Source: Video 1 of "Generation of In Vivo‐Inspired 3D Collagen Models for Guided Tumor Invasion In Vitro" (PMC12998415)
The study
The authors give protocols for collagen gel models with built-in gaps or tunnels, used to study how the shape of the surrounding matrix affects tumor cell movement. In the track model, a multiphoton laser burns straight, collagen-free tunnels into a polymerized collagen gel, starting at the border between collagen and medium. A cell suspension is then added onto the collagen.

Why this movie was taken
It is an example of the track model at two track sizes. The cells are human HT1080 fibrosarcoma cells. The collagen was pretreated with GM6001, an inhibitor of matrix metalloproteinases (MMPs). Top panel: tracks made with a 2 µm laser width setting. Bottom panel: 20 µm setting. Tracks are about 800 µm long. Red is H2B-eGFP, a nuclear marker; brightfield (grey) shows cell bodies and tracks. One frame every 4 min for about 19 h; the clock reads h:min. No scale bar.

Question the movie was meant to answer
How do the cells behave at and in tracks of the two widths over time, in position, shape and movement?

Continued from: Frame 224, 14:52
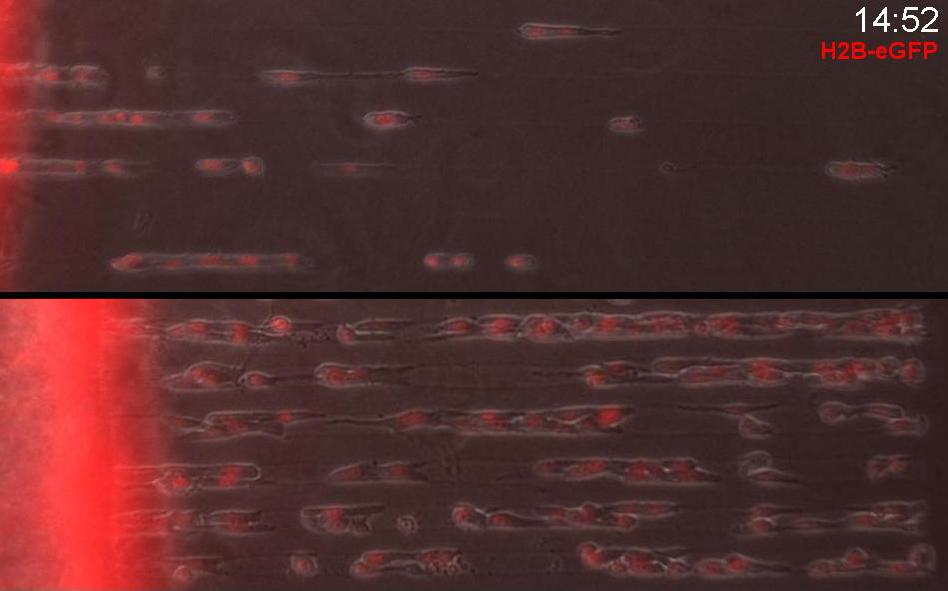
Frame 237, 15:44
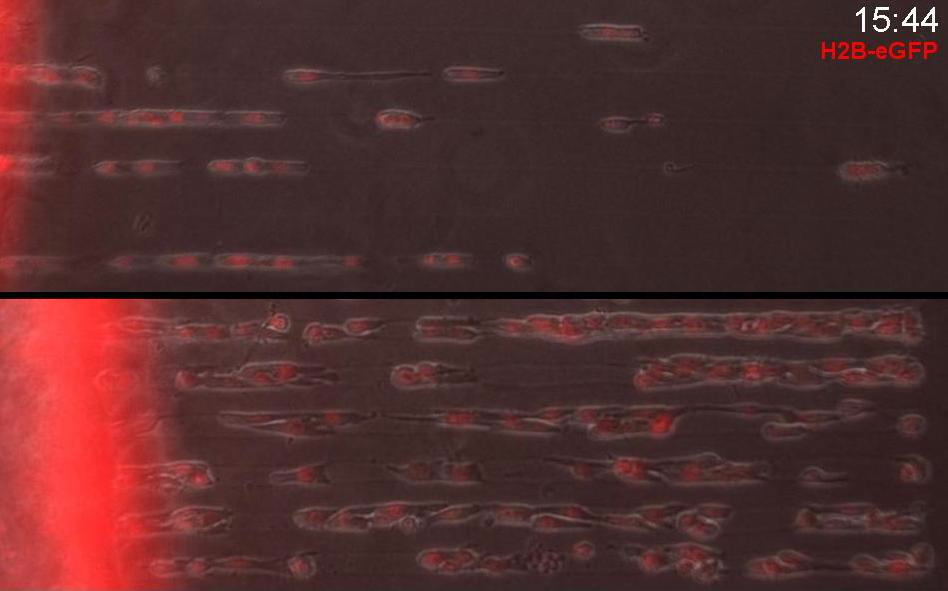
HT1080 cells now meet head-on in a narrow track. The reversed cell, still heading toward the border, reaches the rounded, motionless cell and its follower by about 15:36, so that cell now has neighbours on both sides. The reversed cell's former partners hardly advance and hold fine, branched processes ahead of a blunt front, perhaps because they are close to the tunnel's far end and only thin processes enter the uncut collagen. A two-cell tandem in another track withdraws its long forward process by about 15:32 and stops, although the tunnel ahead looks free. Elsewhere a leader breaks away and contracts, while its follower keeps a long thin process pointing after it. The packed train stretches forward from a fixed rear, but the three cells ahead still hold their place.

A wide track shows the opposite outcome. A rounded cell at the tunnel edge, with thin processes angled off the track axis, stays put while two cells behind it pass, one by 15:20 and another by 15:36. Followers compact further behind the fixed far-end groups, although one far-end cell turns back in another track. In another, a cluster of small H2B-poor vesicles moves inward ahead of a group, possibly a dying cell being pushed.

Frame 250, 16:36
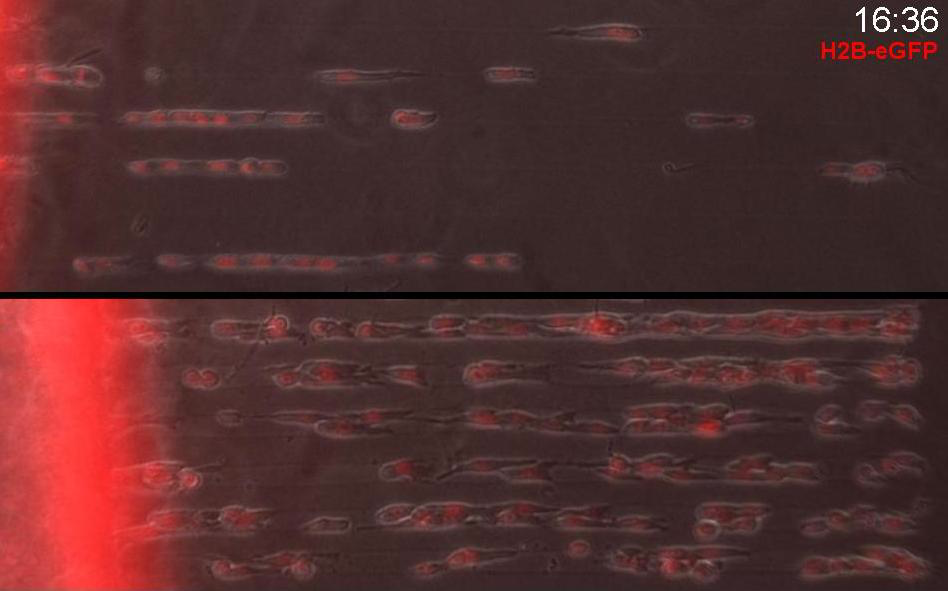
HT1080 cells in a narrow track exchange neighbours and, in one case, apparently order. In the three-cell queue, the middle cell leaves the rear cell and rejoins the front one by about 16:28, all three still in sequence, confirming that it shuttles. Near a far end, the two remaining partners overlap by 15:44, and by 16:24 the smaller, dimmer nucleus that had been in front emerges behind the other and moves toward the border, so it probably squeezed past. The stopped tandem sends a new process toward the border from about 16:04, the start of a possible reversal. The packed train stretches forward to the rear cell. Another long train clears the border as its back catches up, while the spot-led segment resumes its advance and becomes the fastest unit. At the head-on encounter, cells from behind join the stalled group, whose front end retreats.

In one wide track, the vesicle-rich cluster keeps moving inward while a gap opens behind it. This weakens my idea of a dying cell being pushed; a motile vacuolated cell, or debris carried by one, fits better. One far-end group loosens as cells extend back into free track, so a dead end need not trap them. Near the border, two adjacent round bodies emerge from the glare already paired by about 16:00, perhaps daughters, although no metaphase plate is resolved.

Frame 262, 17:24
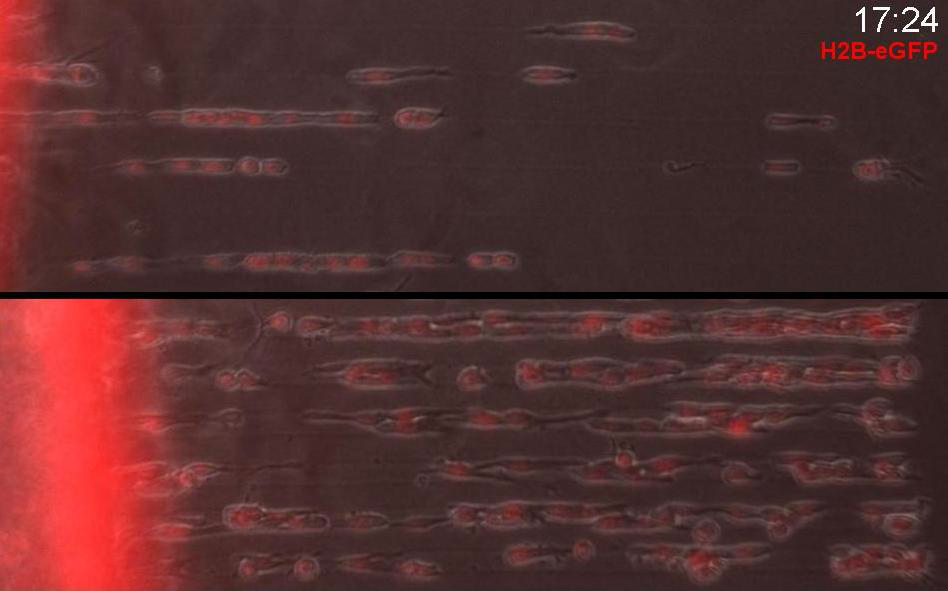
HT1080 cells in wide tracks now keep traffic moving around neighbours that round up and stop. A rounded cell in a mid-track group stays put at the tunnel edge while its companions leave it by about 17:00 and followers then move alongside. It bulges past the edge, so the uncut collagen probably gives elastically. It may be rounding for mitosis, but no chromatin plate shows. In another track, the cell anchored by off-axis processes also stays while the strand slides past. Followers compact further against the far-end groups, whose tips remain fixed.

In the narrow tracks, the smaller far partner separates by about 17:16: it heads toward the border with its own H2B signal while the other stays near the far end, confirming two cells and another reversal. The tandem that stopped with free tunnel ahead now reverses as well, its nuclei shifting toward the border from about 17:08 behind the new process. The spot-led segment is again fastest. The long train behind it stretches toward a nearly motionless cell, a likely new blockage, while the packed train's front pair still holds its place. At the head-on encounter, the front stays fixed as the rear extends back toward the border.

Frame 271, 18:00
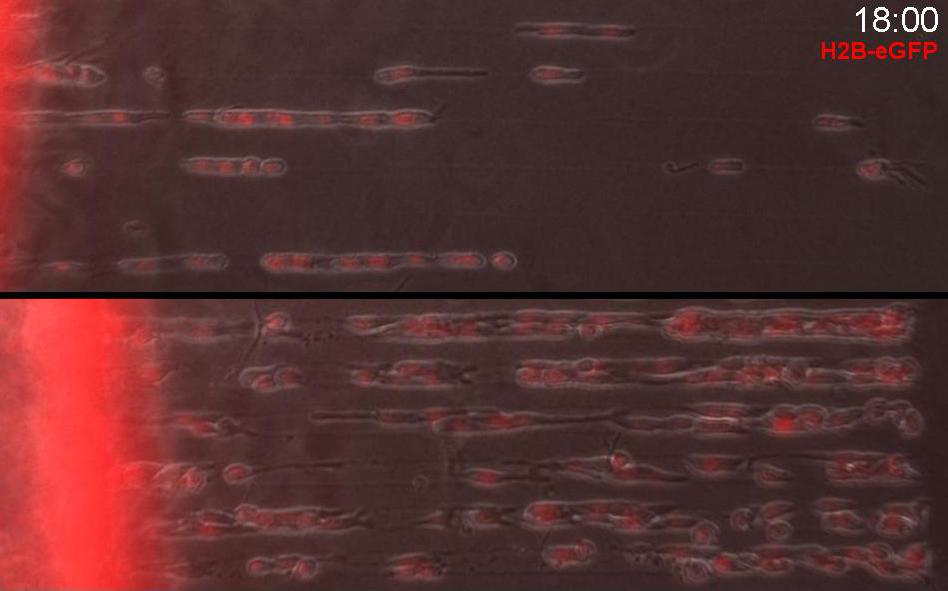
HT1080 cells in the narrow tracks turn the likely blockage I noted into a real one. The long train meets the nearly motionless cell by about 17:36 and becomes one continuous file behind it, while its front gains nothing. The packed train likewise catches its front pair. The leading cell of that pair now sits rounded and alone while the other joins the train, whose rear contracts away from the lagging cells. At the head-on encounter, the rearmost cell detaches by 17:44 and heads back to the border, relieving crowding, perhaps by contact-triggered repolarization. The second reversed far partner also keeps moving borderward, while the cell it left stays at the far end with several fine processes fanning into the collagen but no body following. The spot-led segment shortens and its body stops by about 17:56, not far short of that depth, so it too may be near its tunnel's end.

In the wide tracks, a cell passes the neighbour anchored by off-axis processes, and a once-isolated rounded cell joins the strand ahead of it. Middle strands close up with far-end groups, whose tips stay fixed. A rounded cell at a tunnel edge remains in place undivided, so mitosis is still unconfirmed.

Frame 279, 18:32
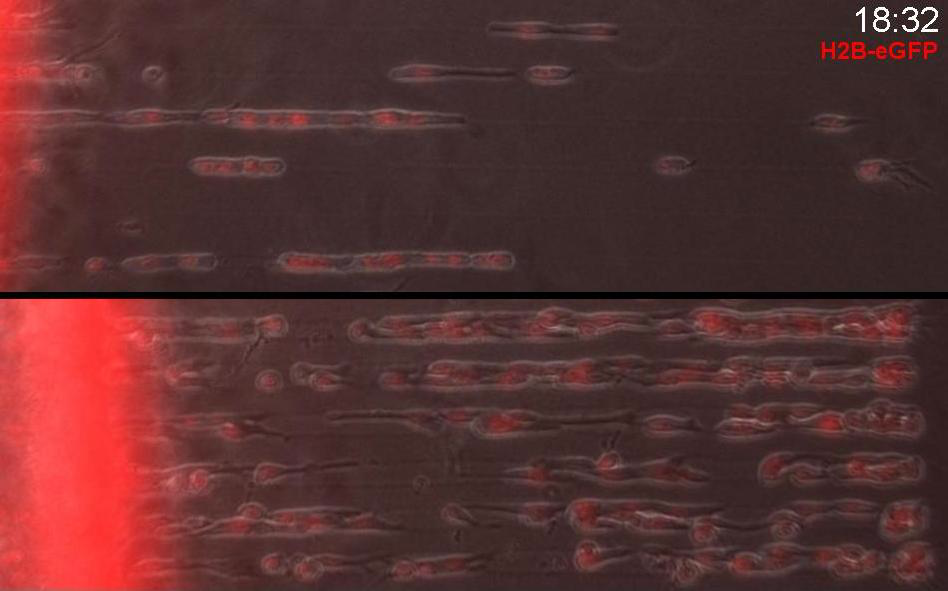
HT1080 cells now complete a reversal in a narrow track with free tunnel ahead. The two-cell tandem that had turned a process toward the border lengthens as its rear nucleus moves borderward, and by 18:28 its front withdraws too. The two cells have travelled in contact since they joined, so no obstacle ahead is needed for repolarization, but contact between the two cannot be excluded as a cause. The second reversed far partner keeps moving borderward and its body meets the curled remnant that the first reversed cell left behind; the cell released from the head-on group has nearly regained the border. The spot-led segment and the last far partner stay in place. The blockage ahead of the long train begins to yield: its oblique front process gives way to a straight one reaching farther along the tunnel. The packed train instead absorbs the rounded cell in front by about 18:28, compacting mainly from its rear, consistent with actomyosin contraction.

In the wide tracks, followers close gaps to form longer files, and separate cells join one far-end group by 18:28. The far-end tips still do not advance, as expected with collagen cutting blocked. The cell with off-axis processes stays put, and a rounded edge cell remains undivided.

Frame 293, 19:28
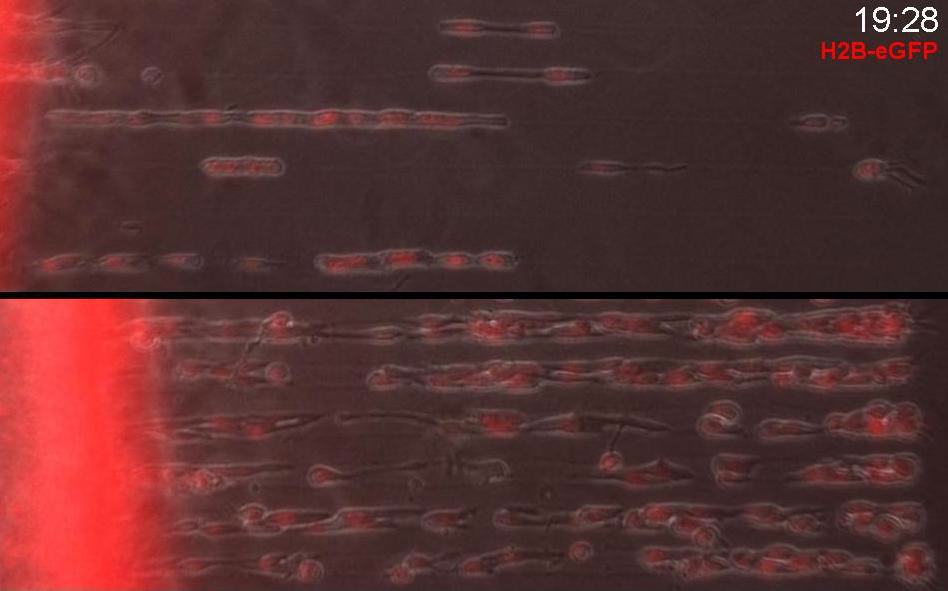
HT1080 cells in the narrow tracks resolve some blockages while others persist. The long train moves inward at both ends and clears the border as its front extends along the tunnel, so the blockage has truly yielded. In another track, a follower meets the cell ahead by about 19:00 and the two continue in tandem. The packed train's front stays fixed and its rear cell drops out around 19:00, so shedding as well as contraction shortens it. The reversed tandem now travels borderward as a whole, one nucleus at each end. The second reversed far partner also continues, its nucleus leading and a long thin tail behind, which may be slow rear release or the old remnant drawn out after it. The spot-led segment, stopped since about 18:00, extends a process toward the border by 19:24, perhaps starting to turn as others did near a far end.

In the wide tracks, cells leave one far-end group after 19:08 and one curls up behind it, whereas other groups compact from the rear. A mid-track leader detaches and advances while the cell with off-axis processes stays anchored. The far-end tips still stop at the same depth, as expected with collagen cutting blocked.

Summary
HT1080 cells use laser-cut tunnels as ready-made paths through collagen that they presumably cannot cut well under GM6001. Tunnel walls set their direction; traction and contraction probably drive them, since blocking contractility in this assay roughly halves speed (PMC9110550). At 00:00 a few cells lie single file in narrow tracks, while many more occupy the wide ones. By 08:28 the wide tracks hold loose, partly side-by-side strands that split, merge and reverse. Cells divide in wide tracks (04:56, 07:32, 09:40) and also, elongated, in a narrow one (04:28–04:44). Leaders in four wide tracks have stopped at one common depth by 10:44, probably the track ends, and followers pack behind them through 19:28. Narrow tracks fill later and more sparsely. Their cells elongate, queue behind stalled leaders and are released in bursts, as when the packed train spreads at 11:48. They also reverse: a cell separated from the far group heads back from 11:56 and meets others head-on at 15:36. By 19:28 single-file trains persist, and at the far ends only thin processes enter the collagen.

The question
The movie answers the question partly. On position and shape it is clear: cells follow tracks at both widths, as slender single files in narrow tracks and broader, multi-row strands in wide ones (08:28, 12:40, 16:36, 19:28). At 19:28 cells and their processes occupy roughly 65–96% of each wide track's length but 25–64% of each occupied narrow one. On movement, wide-track cells pass one another (04:00–04:40, 13:32–14:04, 15:20–15:36). In narrow tracks queues dominate and passing is rare: cells squeeze past a small H2B-free body (by 07:00 and 10:20), and nuclei apparently change order twice in the far group (04:44–05:24, 15:44–16:24). Reversal occurs in both. Speed differs inconsistently here: wide-track leaders were faster around 04:56, but unobstructed narrow-track cells later kept pace. The source study reports averages of 0.5 µm/min in narrow and 0.7 µm/min in wide tracks, and narrow walls pushed outward (PMC9110550). In this movie, tunnel widths, nuclear deformation and seeding density are unmeasured, and without a GM6001-free control the inhibitor's contribution remains unknown.

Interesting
1. Narrow-track cells reverse for hours, after separating from partners (from 11:56, from 16:24) and once as a two-cell tandem with free tunnel ahead (16:04–19:28). Polarity may flip front to rear without the body turning. I am confident of the reversals, unsure of the cause; contact within the tandem could matter. Test: image Rac or RhoA activity and a centrosome marker, with single cells per tunnel.

2. A cell in a narrow track divides without rounding up, its chromatin plate across the tunnel and daughters separating along it (04:28–04:44); one daughter then apparently slides back past its neighbour. Elongated division also occurs in HT1080 cells in 12 µm channels (PMC4872764). Confinement may orient the spindle while soft walls still let cells rearrange. I am confident of the division, less of the passing. Test: label single cells in different colours and compare soft and stiff tunnel walls.

3. Side processes enter collagen in narrow tracks (08:28) and at a narrow far end (13:40–19:28), yet nuclei do not follow. Fibril pores may admit thin processes while excluding nuclei, or residual cutting may occur. Moderately sure. Test: image collagen by reflection or second harmonic signal, vary pore size, and stain cleaved collagen with and without GM6001.

